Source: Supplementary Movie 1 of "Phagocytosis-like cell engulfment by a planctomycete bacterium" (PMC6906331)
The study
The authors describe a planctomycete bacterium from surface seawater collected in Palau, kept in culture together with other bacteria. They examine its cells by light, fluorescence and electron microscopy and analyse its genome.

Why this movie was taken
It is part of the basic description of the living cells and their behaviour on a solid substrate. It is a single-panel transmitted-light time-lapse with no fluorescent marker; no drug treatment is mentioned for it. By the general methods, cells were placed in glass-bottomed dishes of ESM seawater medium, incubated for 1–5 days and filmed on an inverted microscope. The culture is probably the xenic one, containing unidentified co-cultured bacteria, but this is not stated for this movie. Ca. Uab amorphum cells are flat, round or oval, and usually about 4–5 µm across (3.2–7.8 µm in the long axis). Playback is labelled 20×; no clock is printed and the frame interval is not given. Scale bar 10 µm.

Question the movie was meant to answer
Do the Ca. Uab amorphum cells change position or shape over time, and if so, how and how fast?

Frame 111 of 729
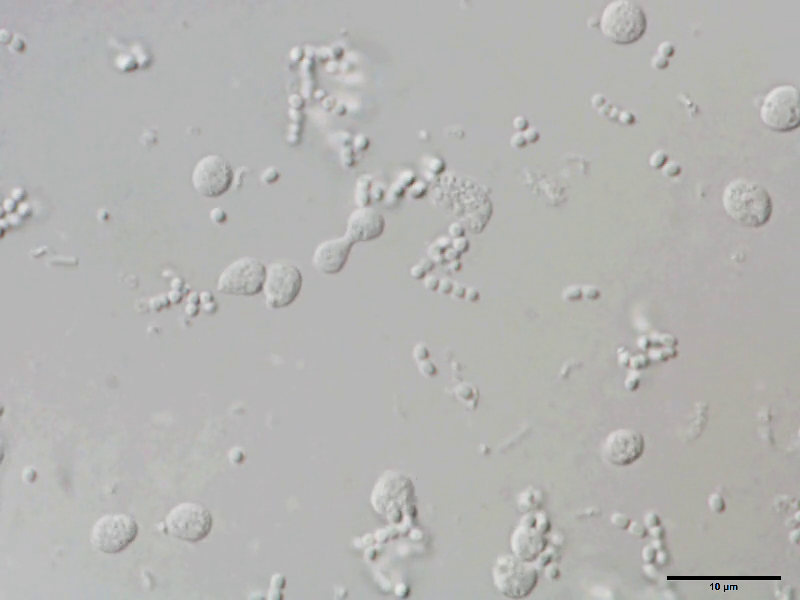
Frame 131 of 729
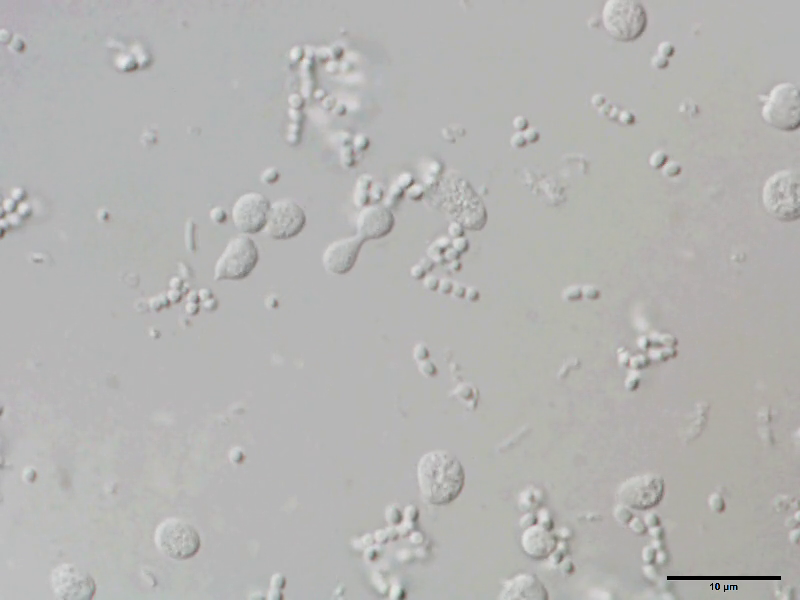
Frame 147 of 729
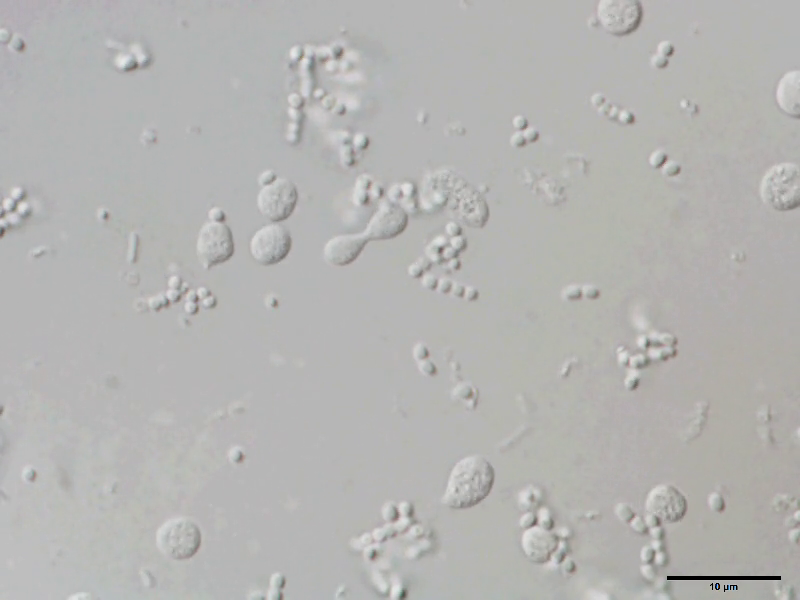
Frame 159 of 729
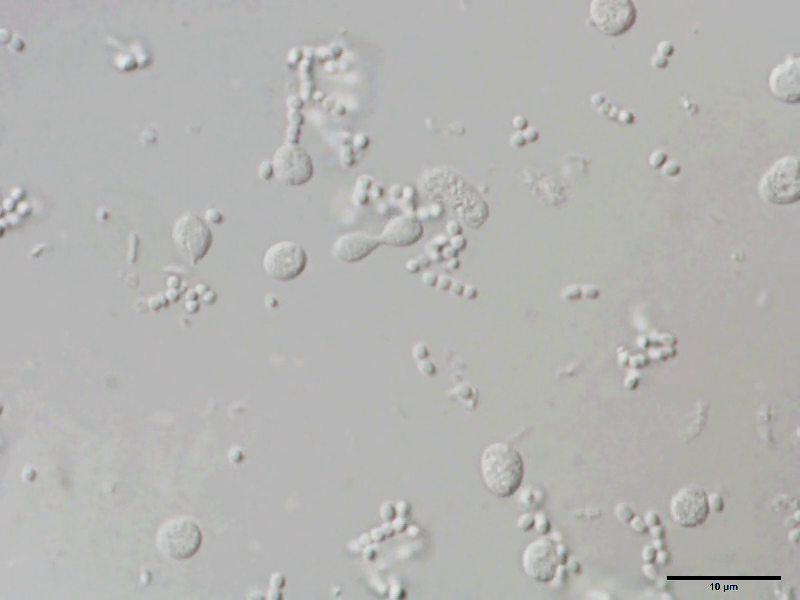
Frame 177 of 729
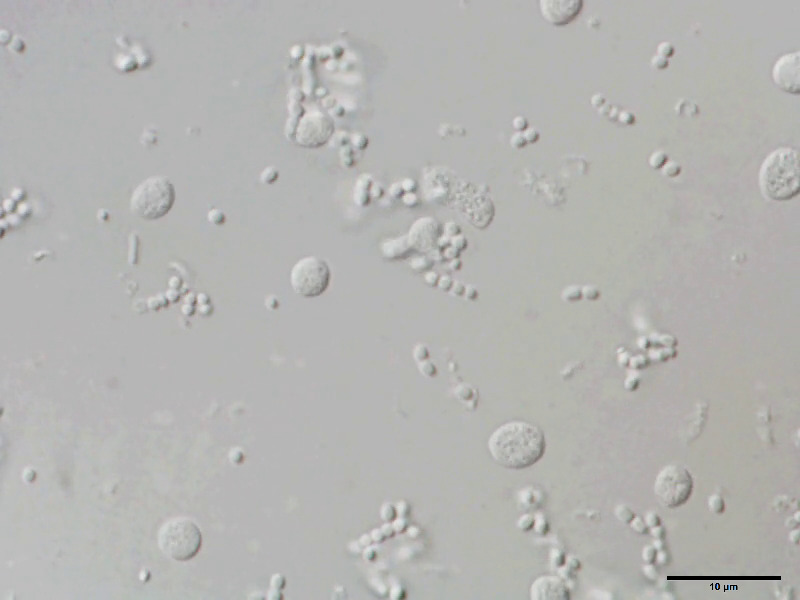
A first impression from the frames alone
Cells seem to gather thin strands and loose bodies but release cocci, and several then halt for a long time. Seen: glass-attached cocci nearly always reappear after contact, while strands or loose bodies stick, are towed and disappear from view in three cells. The lower-left cell then stays near the spot for roughly 300 frames or more, the newcomer halts for about 50, and the strand-towing cell parks at a trio for about 55. The species is known to engulf other cells. Inference: if uptake occurs here, loose slender material is a better candidate than the cocci, and halts could be handling time. Tethering by the same material explains the halts equally well, and one lower-left restart dragged a thread.

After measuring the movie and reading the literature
Loose bacteria often vanish; fixed cocci stay behind
In one movie, 6 of 8 loosely held bodies touched by crawling Uab cells disappeared from view while 6 of 6 clearly touched groups of firmly stuck round bacteria stayed, but uptake was not seen directly and long stops did not consistently follow the losses.

Two tests that the claim needs are missing. Nothing here shows that a lost body is inside a cell, and halt lengths could not be compared across all contacts, because my automatic contact test missed contacts plain by eye. What follows is a hand count in one movie.

All three losses are real. The lower-left cell touches a curved strand at 105, trails its shrinking end and has nothing attached at 117; it then almost stops from about 125 to 405. A right-hand cell tows a tag from 229 to 255, gone at 257. A newcomer moves a loose body at 359-363 that is gone at 365 and absent when the cell leaves. This third body is a coccus, so only two of three losses concern slender material.

Across the movie, 6 of 8 loose bodies that I saw touched were lost from view. One of the other two was probably released as a rod that settled on the glass, an event the first reader said would refute the idea; the other, a shaggy strand, stayed. Among fixed bodies, 14 of 14 coccal objects persist, but only 6 have clear contact; 6 of 6 of those remain, one displaced. One covered fixed rod also remains. Attachment therefore fits better than shape. Against this, several strongly wiggling bodies persisted, one faded before its detected contact, and a coccal cluster left focus.

Only 2 of 6 losses were gradual, as engulfment should be. The abrupt losses in the second and third cases suit detachment at least as well.

Halts do not follow losses consistently. Two of the three named cells stop soon afterwards; the towing cell keeps 2.5-2.6 um per 10 frames and parks 80 frames later at cocci. Two other cells sit at coccal clusters for about 310 and 370 frames, though one had trailed a tag first. Movie 2 shows a nearly stationary cell taking in a rod, so handling time remains possible for two cells; tethering does too, since the lower-left cell restarts drawing a thread.

The source paper reports engulfment of rods and of a coccus, and uses Movie 1 for locomotion only. The nearest later paper says these cells seem to engulf every bacterium encountered. What is left is a narrow exception: firmly fixed bacteria touched and not taken, cause untested. Offering one strain loose or glued, with an external quench, would decide it.

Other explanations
1. Detachment or washing away, not uptake (about 50% for each of cases 2 and 3): both objects are wholly outside in one kept frame and absent in the next, while published uptake takes tens of seconds to minutes; rods break free in a check. Against: 2 of 6 losses shorten gradually.
2. Shape preference, slender over round (about 15%): for it, coccal chains touched for hundreds of frames are not visibly depleted. Against: 1 of 6 lost bodies is a coccus, 1 of 1 fixed rod is spared, 1 slender body is probably released, and the paper shows Staphylococcus uptake.
3. Halt = handling time in all three cells (about 5%): contradicted by case 2. Possible for case 1 and case 3 (about 35% each). The cell that lost (35,258) also kept moving. The cell with the stub was slow, but its earlier speed is unknown.
4. Halt = sticking or tethering (about 35% for case 1): for it, teardrop restart with a thread. Against: nothing visible holds the cell for most of 125-405.
5. Image artefact (under 3%): stable registration and unchanged fixed objects.

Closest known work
PMC6906331 (opened): same organism and movie; reports uptake of rods and of one coccus species; no comparison of prey within Movie 1 and no halt analysis.
PMC11481906 (opened, main text; its figures and movies not viewed): nearest paper. It says UA 'seemed to engulf every bacterium encountered on the surface', moves little, feeds in its proximity, and forms threads between dividing cells. What is left as new: in this one movie, 6 of 6 clearly touched fixed coccal objects and 1 of 1 fixed rod are not taken, a narrow exception to that statement.
PMC11032199 (not opened, abstract opening in search): kinases in phagocytotic planctomycetes.
Protist prey-shape search: general grazing papers, none opened.

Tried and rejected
Automatic contact detection failed its positive control: it missed plain contacts at (218,214) and (272,175), so contacts are by eye, no contact rate is claimed, and 8 of the 14 coccal objects have no verified contact. Two of the 29 object positions used in that test, (60,200) and (88,573), gave blank pre-contact windows, and (237,180) gave an unusable one, so their wiggle values are discarded. Some glass control positions were crossed by cells early, so they are not clean blanks. Automatic tracking merged cells with coccal clusters; halts there were read from crops. A clean split by wiggling failed. Hiding under the cell (case 3) was tested by waiting for its departure: the body was not there. Not run: matched halt lengths after strand, coccus and no contact over all cells, because contacts and clustered cells could not be segmented reliably. Time scale: median moving speed 0.21 um/frame against 8-16 um/min suggests 0.8-1.6 s per frame, inference only.

